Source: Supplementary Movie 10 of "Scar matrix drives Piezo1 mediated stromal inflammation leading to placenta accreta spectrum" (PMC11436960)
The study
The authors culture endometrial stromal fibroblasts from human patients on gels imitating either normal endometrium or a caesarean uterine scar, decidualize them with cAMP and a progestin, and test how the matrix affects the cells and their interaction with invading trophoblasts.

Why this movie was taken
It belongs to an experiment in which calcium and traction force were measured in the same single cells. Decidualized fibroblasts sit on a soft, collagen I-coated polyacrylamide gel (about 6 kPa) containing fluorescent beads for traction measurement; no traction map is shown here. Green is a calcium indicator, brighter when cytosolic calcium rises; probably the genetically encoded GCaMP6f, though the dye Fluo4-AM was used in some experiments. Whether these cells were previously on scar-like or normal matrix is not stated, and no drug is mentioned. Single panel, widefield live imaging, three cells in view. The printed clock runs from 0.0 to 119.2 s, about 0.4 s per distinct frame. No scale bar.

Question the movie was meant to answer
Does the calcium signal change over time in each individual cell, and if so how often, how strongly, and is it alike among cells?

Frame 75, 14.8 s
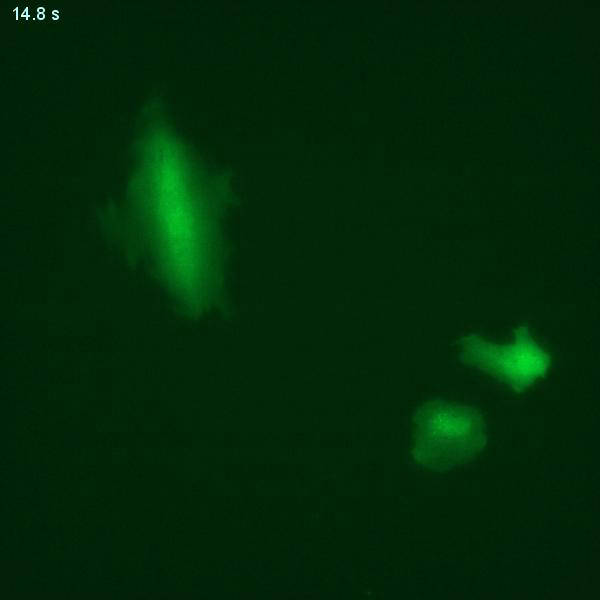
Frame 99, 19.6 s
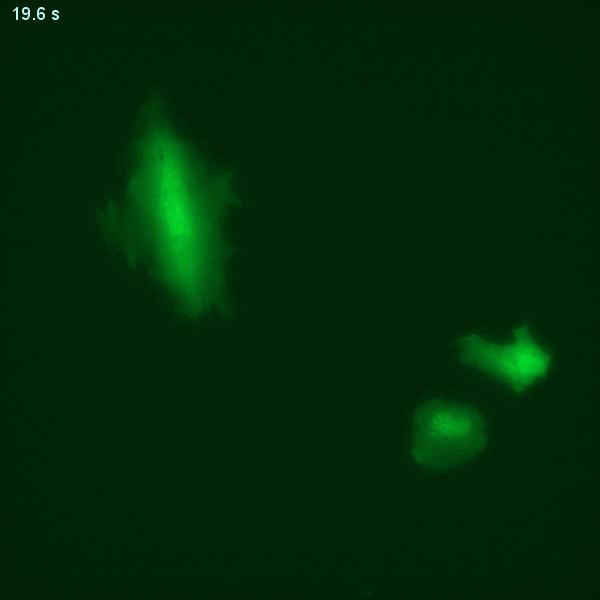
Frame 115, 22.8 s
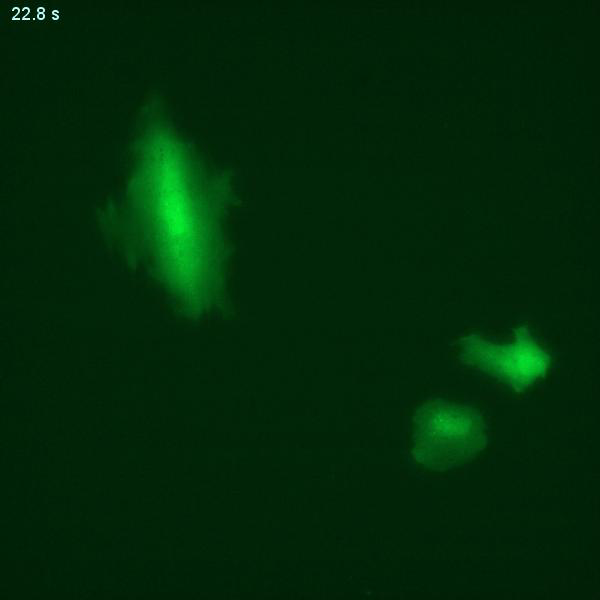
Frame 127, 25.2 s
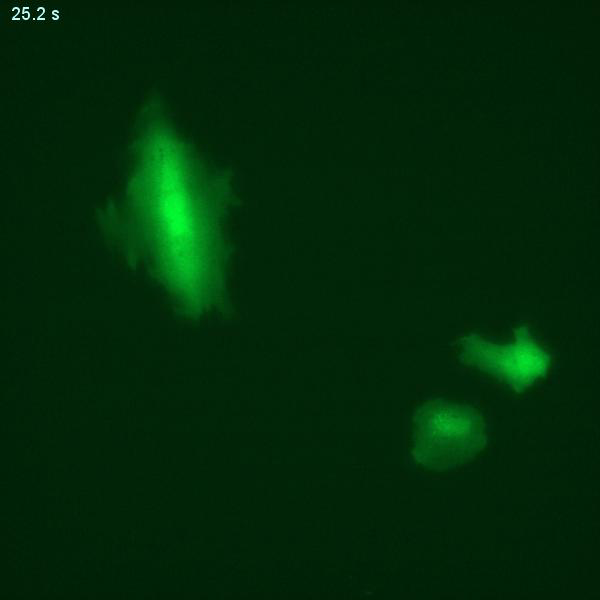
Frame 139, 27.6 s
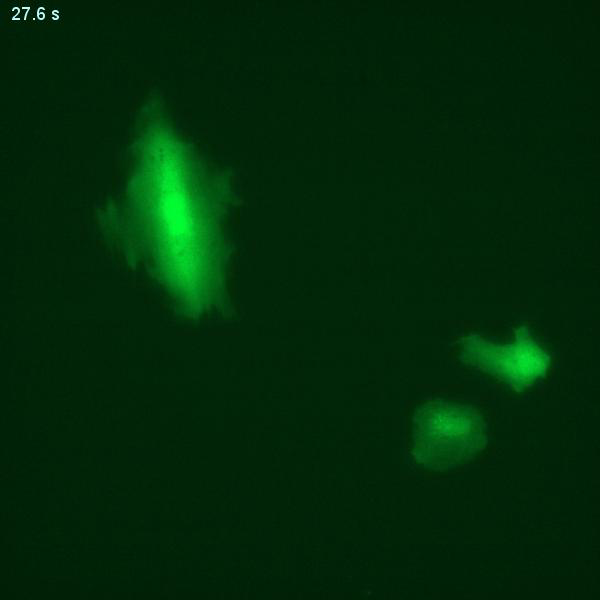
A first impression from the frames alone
Both large calcium rises start in the same side lamella and reach the ends seconds later. Seen, using the relative changes measured in the notes: in both transients the lamella facing the neighbours gains proportionally first (about 25% by 14.8 s; almost 30% from 82.8 to 93.2 s). It reaches half its rise about 4 to 5 s before the ends, and the ends then catch up. The opposite lamella is also thin but gains late, with the ends (101.6 to 103.6 s). Established: a thin region with much membrane for its volume fills faster when calcium enters through the plasma membrane. Inference: thinness alone does not explain why one lamella leads and the other lags, so a fixed local feature is likely, such as clustered stretch-sensitive or store-operated channels, active adhesions or a responsive patch of ER. In a cell that pulls on its matrix, this could be a mechanosensitive pacemaker site.

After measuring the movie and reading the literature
Two calcium waves start at one cell edge
In one human uterine-lining fibroblast, both calcium rises recorded over two minutes reached half height first in the same thin side flap and four to five seconds later at the cell's two ends; why that flap leads was not tested.

The test that would decide the mechanism could not be run: the raw traction field is not among the files, and no drug or channel block was applied to this cell. What follows is timing in one cell.

A spindle-shaped decidual fibroblast on a 6 kPa gel shows two slow calcium rises in two minutes. In 2 of 2, the right-upper lamella reaches half its rise first, at 20.4 and 97.8 s; the ends follow at about 25 and 102-103 s. Timing maps of the two rises nearly coincide (r 0.92), an unconstrained search puts the origin in or at the inner edge of that lamella in all four fits, and delay grows with distance at roughly 20 um/s. Drift is negligible and halo subtraction leaves the order unchanged.

Several measurements limit this. The lead is lost by about 75% of the rise in transient 1. The lead lamella has a smaller peak, which favours an early half-rise, although its early fractional gain is also the largest at both tested windows. The left-upper edge is close behind, and slightly higher before about 14 s. The opposite lamella is intermediate rather than as late as the ends, and the part of the side nearest the neighbours does not lead. One neighbour brightens by about 12% during transient 2, so outside influence is unlikely but not excluded.

Thinness alone does not explain the order: the equally dim opposite lamella lags by two to three seconds. A persistent local feature is a fair inference from two events, no more. Its nature is untested.

The mechanosensitive pacemaker is not supported. The paper prints this cell's traction map (Fig. 5F, C1): strong traction at top, lower left and bottom, pale at the right. The picture is small, offset and aligned by eye, so it weighs against the idea without excluding it. PIEZO1 flickers elsewhere lie close to traction hotspots.

Outside this movie, 1 of 3 cells in Movie 8 clearly repeats its start region, one switches ends and one is unclear; two repeating regions in Movie 11 are confounded by neighbours and the crop edge. No general rule follows.

The paper uses whole-cell frequency and amplitude, and the passages and figures read report no start site. Supplementary Fig. 7G and 5G-H were read only as legends. Immobile release sites that often initiate global signals are established, so this is a new case of a known kind. What remains new is one cell whose wave start and strong traction appear to lie apart, testable in the authors' 27 co-measured cells.

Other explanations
1. Mechanosensitive (PIEZO1) pacemaker at a traction site. Needed test: wave origin against registered raw traction in the same cell; not possible from the files given. For: the paper links PIEZO1 and contractility to event frequency; PIEZO1 flickers cluster at traction hotspots. Against: Fig. 5F traction map of this cell shows strong traction at top, lower left and bottom and only pale traction at the right. That map is small, offset by about 50 px, aligned by eye and taken after imaging: weak evidence. About 0.12.
2. Thin region fills faster. Against: the equally dim left lamella (baseline 13.7 against 15.9) lags 2.3-2.8 s in thin blocks, and brightness does not predict timing. Brightness is only a proxy for thickness. As sole cause about 0.07.
3. Normalisation, scatter, clipping or drift. Normalising to a smaller local peak could exaggerate the lead, but early fractional gain, which does not use the peak, is also highest there at both tested windows. Scatter from the body would make the lamella follow the body. About 0.06.
4. Chance: two events from several possible start sites. For: n = 2; one Movie 8 cell switches. About 0.2.
5. Signal from neighbours. Against: the nearer right-lower edge is late; cell 3 is flat. For: cell 2's box signal drifts up and gains about 12% between 96 and 104-112 s, overlapping transient 2, with no clear counterpart in transient 1 (coarse 8 s samples). Not resolved; about 0.05.

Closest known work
Nearest: PMC5702060 (opened): calcium puffs recur at immobile sites in HEK293 cells, and its introduction cites work since 1990 that such sites often initiate global signals. Same: fixed initiation sites. Differs: stimulated cells and TIRF puffs. Left as new: one spontaneous example in a decidual fibroblast with a published traction map.
PMC6685976 (opened): traction evokes local PIEZO1 flickers near force-producing adhesions. Differs: local flickers, not whole-cell waves; here the start region does not appear to match strong traction.
PMC4203723 (opened): stretch-initiated oscillations in human mesenchymal stem cells need stretch-activated channels, actomyosin and PLC; passages read map no start site.
PMC8302619 and PMC7253181 (abstract openings only): KRAP-tethered IP3 receptors as fixed puff sites; puffs in the rising phase of global signals.

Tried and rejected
The clipped core looked as early as the lamella but saturates and was set aside. Half-fall times lie close together (40.0-42.2 s) and do not separate thickness from position. Small bumps in the lead lamella near 8, 16 and 84 s are too close to noise to count as flickers. Automatic cell detection in Movie 8 picked up bleaching and was replaced by hand-placed boxes. The first bootstrap script failed on a print error and was rerun. An earlier draft called fixed origins common and both neighbours silent; the counts (1 of 3 clean cells) and the cell 2 trace do not support that, so both statements are withdrawn. Literature searches found no start-site map in endometrial stromal cells, limited to titles and abstracts in PubMed Central.

